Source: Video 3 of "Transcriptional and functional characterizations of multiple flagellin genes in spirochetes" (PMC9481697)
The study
The authors ask what the several flagellar filament proteins (FlaA, FlaB1, FlaB2, FlaB3) do in the oral spirochete Treponema denticola, whose flagella lie inside the cell, between the outer membrane and the cell cylinder. They compare wild type (ATCC 35405) with four mutants, each with one filament gene replaced by an erythromycin resistance marker.

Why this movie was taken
It is one of five videos of live cells under dark-field microscopy, a label-free method in which cells look bright on a dark background. The file does not name the strain; if the videos follow the order of the text (wild type, ΔflaA, ΔflaB1, ΔflaB2, ΔflaB3), this is ΔflaB1, but that is unsure. For the paper's cell tracking, cells were in medium with 1% methylcellulose, which makes it viscous, and were recorded for up to 30 s; this movie was probably taken the same way. Single panel; the X and Y arrows at lower left each mark 30 µm. No clock is printed and the frame interval is not given.

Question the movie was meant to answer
Do cells of this strain move, and if so how and how far?

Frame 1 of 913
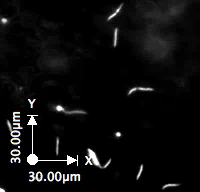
Each slender cell here is a *Treponema denticola* spirochete whose propulsion machinery is hidden inside it. From other work, motors anchored near both poles turn flagellar filaments that run through the periplasm, between outer membrane and cell cylinder, and overlap near mid-cell. Ion flow across the inner membrane powers them. The filaments have FlaB proteins in the core, with FlaA associated as a sheath. As they rotate against the flexible cylinder, the body counter-rotates and bends, and a helical or wavy body can then push through viscous fluid, such as the methylcellulose probably used here. The experiment asks whether a strain, possibly one lacking FlaB1, can still turn that rotation into travel.

The cells lie scattered and mostly separate, about 10 to 18 µm long, some nearly straight and others gently bent; any fine helical coil is not resolved. One cell joins or overlaps a bright round body at one end, perhaps a membrane bleb or spherical form, or merely a particle. Another thin, hooked cell extends from a thick bright mass, probably several cells clumped together or a cell stuck to debris, which could hold it in place. A single frame cannot show whether the motors are turning, so these shapes are only the baseline for judging rotation, flexing and net displacement.

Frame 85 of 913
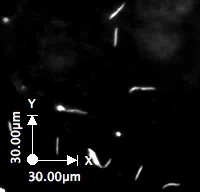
Some of these spirochetes are turning their bodies while gaining almost no ground. The lower-right curved cell brightens rhythmically from the end nearest the lower-right rod to its far end, about once every 34 frames (1.1 s if the movie lasts about 30 s), while its overall arch persists. Bends moving through the focal plane in one direction, cycle after cycle, fit a body rolled by periplasmic flagella; thermal flexing should be irregular. The uppermost cell kinks and straightens at a similar pace, and the tips of the lower-left rod alternate in brightness more slowly.

Little of this becomes travel. The uppermost cell and the hooked cell near the centre shift about 1 to 1.5 µm, and two specks near the left edge drift as far in much the same direction, so slow fluid flow probably carries them. The lower-right rod tilts by about 5° and slips under 1 µm against that drift. The second rod, the lower-left rod and the thick mass stay put. The cell joined to the round body reshapes only slightly.

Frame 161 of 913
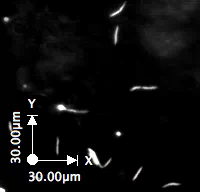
The spirochetes keep rolling, and one makes a short dash. The second rod, still until now, slips about 1 µm along its own axis within roughly 16 frames (near frames 123 to 139), both ends together, then nearly halts; in all it gains about 1.3 µm. That is about 2 µm/s if the movie lasts 30 s, far faster than the specks drift, so brief thrust from its periplasmic flagella explains it better than flow.

The lower-right curved cell passes about two more waves toward its far end at first as fast as before, and the tips of the lower-left rod alternate about every 50 frames although its body stays in place. Their motors are therefore probably turning without producing travel. The uppermost cell relaxes and becomes clearly kinked again. The sag in the cell joined to the round body moves outward along its free length. The uppermost and hooked central cells shift about 1 to 1.5 µm with the specks. The lower-right rod swings about 7° and slides about 1 µm against them.

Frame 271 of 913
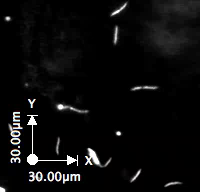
Bending waves are visible in three cells, yet they do not go with travel. The lower-right rod slides about 1.6 µm along its axis against the drift, nearly all of it before about frame 215. It then pauses and becomes visibly curved while bends start passing from its upper to its lower end, the direction in which it had been creeping. A wave on a smooth body should push it the opposite way, so these bends would oppose the creep and do not explain it.

The lower-left rod repeats its own cycle about every 50 frames, with brightness passing from upper to lower end, while its centre moves less than 0.3 µm. Its motors therefore probably turn without thrust, perhaps because it touches the glass. The lower-right curved cell continues in the same direction, but slower and less regularly. The second rod rests after its dash. In the cell joined to the round body the sag moves toward the free tip and an opposite bend forms beside the bright body, making a shallow S. One bend migrating outward this slowly could be motor-driven or passive.

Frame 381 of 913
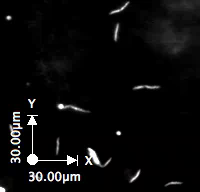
Rotation and travel stay poorly coupled, and one cell's rhythm stops. The second rod advances about 1.8 µm, nearly along its own axis, in two quick slips of about 0.9 µm (near frames 281 to 297 and 327 to 343) separated by rests. Both ends move together and it hardly moves sideways, which fits bursts of thrust from its periplasmic flagella better than steady flow. The lower-left rod makes about two more cycles and then falls quiet after about frame 345, so its motors may have stopped or its bends may no longer cross the focal plane.

The lower-right rod stays almost in place while bends continue to pass toward its lower end until about frame 345, then resumes its backward creep once they fade; its gain is about 0.7 µm. The lower-right curved cell now cycles very evenly, about once every 50 frames. The uppermost cell kinks deeply, nearly straightens and kinks again. The cell joined to the round body loses its distal sag as the bend reaches the tip. The hooked central cell is carried about 1.5 µm with the flow.

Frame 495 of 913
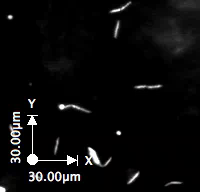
The second rod gives the clearest evidence of thrust so far. It gains another 2 µm or so along its long axis, again unevenly, with quick slips near frames 401 to 417 and 463 to 479, while the specks drift mainly sideways to its path. Thermal motion or smooth flow would not be expected to move a rod in jumps almost purely along its length, so its periplasmic flagella probably push it in bursts.

The lower-right curved cell makes about two more turns at an even 50 frames each, always sending its bends toward the same end, yet it moves only about 0.5 µm with the drift. Its motors thus seem to turn without effective propulsion. The lower-right rod straightens and slides about 1.6 µm backward along its axis with no clear wave on its body. The lower-left rod, now without its rhythm, swings about 9° around its nearly stationary upper end. The cell joined to the round body arches, drawing in its free tip, then reaches out again. The clump stays fixed.

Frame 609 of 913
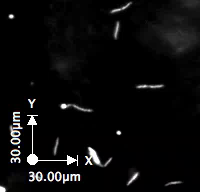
The second rod stops advancing and then backs up. It rests for about 100 frames and, near frames 595 to 611, slips about 0.5 to 0.6 µm backward along its own axis, both ends together, while the specks keep drifting about 1 µm in their usual direction. A quick reversal along the axis is hard to get from steady flow. Reversal of its flagellar motors would explain it, though a brief local disturbance could too. The lower-right rod creeps about 0.7 µm in its usual direction.

The lower-right curved cell goes on rolling, about two turns, though its cycle begins to lengthen and its arch flattens. The uppermost cell straightens fully near frame 580 and then kinks again. The cell joined to the round body is carried along bodily: its bright end shifts about 1.2 µm, much like the specks and the hooked central cell, so that end is not firmly anchored. Its free half turns upward into a shallow S. The lower-left rod slips about 0.5 µm along its length without renewed rhythm.

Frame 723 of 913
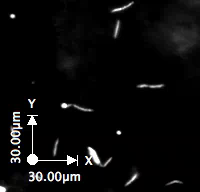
The rolling of the lower-right curved cell slows sharply. It completes only about one cycle over this interval, against roughly two per comparable interval before, and re-arches after flattening. Its motors may be losing drive, or its bends may be turning out of the plane of view; the movie cannot separate these. The uppermost cell also changes more slowly, nearly straightening around frame 700 before its kink returns.

The second rod recovers what it lost, slipping forward about 0.5 to 0.6 µm near frames 631 to 647, and then stays almost still, so its net gain is about 0.8 µm. The lower-right rod slides backward about 0.9 µm along its axis, gradually and without a visible wave, while the specks move about as far roughly the opposite way. A faint haze beyond its upper end does not follow the slide, so it is probably a separate out-of-focus object. The lower-left rod shifts about 0.7 µm lengthwise, both ends together, so it is at most loosely attached. The cell joined to the round body keeps its shallow S.

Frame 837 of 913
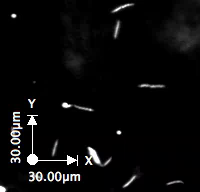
Little rhythmic rolling remains, while the lower-right rod makes its longest slide of any interval so far. It moves backward by nearly 2 µm along its axis, with a small quick slip near frame 800, while the specks drift about 1 µm largely the other way, so simple carriage explains it poorly. No bending wave accompanies it, so the slide cannot be tied to visible body rotation; local counterflow or thrust from bends too fine to resolve both remain possible. The second rod stays within about 0.3 µm of where it was, and its burst-like advance has lapsed.

The lower-right curved cell completes less than one cycle. The uppermost cell straightens near frame 775, partly sags again and then inverts into an arch, as a bent body rolling about half a turn would do. Passive flexing could also reverse it. The cell joined to the round body loses most of its S, both ends shifting together by less than 1 µm, and the stretch beside the bright body dims, probably because that segment has left the focal plane.

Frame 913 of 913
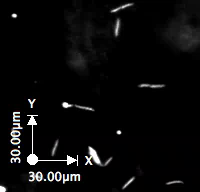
The spirochetes end the movie nearly stalled, with two rods still gaining slightly along their own axes. The lower-right rod slides backward about 1.2 µm, and the second rod resumes its advance, about 1 µm toward the uppermost cell while turning about 4°. The nearer speck drifts only about 0.4 µm and the hooked central cell hardly moves, so uniform flow explains neither rod well. The uppermost cell's arch deepens until about frame 880 and then flattens. The lower-right curved cell makes about one more slow turn.

Over the whole movie that curved cell turned about 15 times, roughly once per second at first, and yet went only about 3.5 µm, in the direction of the drift. Its motors therefore probably worked, and what failed was turning rotation into travel. The lower-right rod's one-way creep reaches about 10 µm, or 0.3 µm/s if the movie lasts 30 s, whereas *T. denticola* is reported to swim at about 6 µm/s in 1% methylcellulose [PMC7225975]. The strain remains uncertain.

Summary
In *T. denticola*, other work shows that ion-powered motors near both poles turn periplasmic flagella, whose rotation rolls and bends the body to push it through viscous fluid. Here some cells visibly turn but travel little. The lower-right curved cell sends bends from one end to the other about 15 times, always the same way: every 34 frames or so at first, every 50 between frames 300 and 560, and much more slowly after 610. The lower-left rod cycles about every 50 frames and falls quiet after frame 345. The uppermost cell kinks and straightens repeatedly, then reverses its curvature before frame 837. In the cell joined to the round body, one slow bend moves out to the free tip by about frame 450.

The specks and the hooked central cell drift about 7.5–11 µm together. The lower-right rod slides about 10 µm roughly the opposite way, near one body length. The second rod gains about 6 µm along its axis, mostly before frame 495, in quick slips of up to about 1 µm, with one backward slip near frame 600. The clump barely moves.

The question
The movie shows that at least one cell, and probably three or more, can rotate, but that none swims efficiently. The one-way waves of the lower-right curved cell (clearest in frames 280 to 600) are too regular for thermal flexing. Shear from the flow would also be too weak, since no cell turns more than about 25° in the plane during all those cycles. Motor-driven rolling is therefore the best reading. The second rod's slips along its axis (frames 123–139, 281–297, 327–343, 401–417, 463–479) are the best sign of brief thrust. The lower-right rod travels furthest, but it pauses while bends cross its body (frames 225 to 345) and moves when none are seen, so its creep may be local flow. Its 0.3 µm/s, if the movie lasts 30 s, compares with about 6 µm/s reported in 1% methylcellulose [PMC7225975]. In the first video of this set, probably wild type, several cells cross tens of micrometres in a recording of similar length. The defect seen here is in turning rotation into travel; the unsure strain prevents assigning it to FlaB1.

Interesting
First, rotation without travel may mean that the filaments still turn but bend the cell too weakly, or that the motors at the two poles are poorly coordinated; a model holds that motors at opposite ends must turn in opposite senses for the cell to swim [PMC7225975]. Contact with the glass could do the same, so I am only moderately sure. Faster imaging that resolves each half of a cell, away from the glass, would test it.

Second, the rolling slows during the recording, and in the lower-left rod it stops. Loss of ion-motive force in this anaerobe, through oxygen or illumination, is possible; so is bending out of view. I am unsure. Recording with less light or under nitrogen, with a membrane-potential dye, would tell.

Third, the hooked central cell, about 17 µm long against 11–12 µm for the rods, keeps a dim notch at the same place near mid-cell throughout while its bends change, so the notch is probably structural, perhaps a division site. The uppermost cell's fainter notch shifts and may be only a bend. Membrane or peptidoglycan labelling, or cryo-electron tomography, would test this.

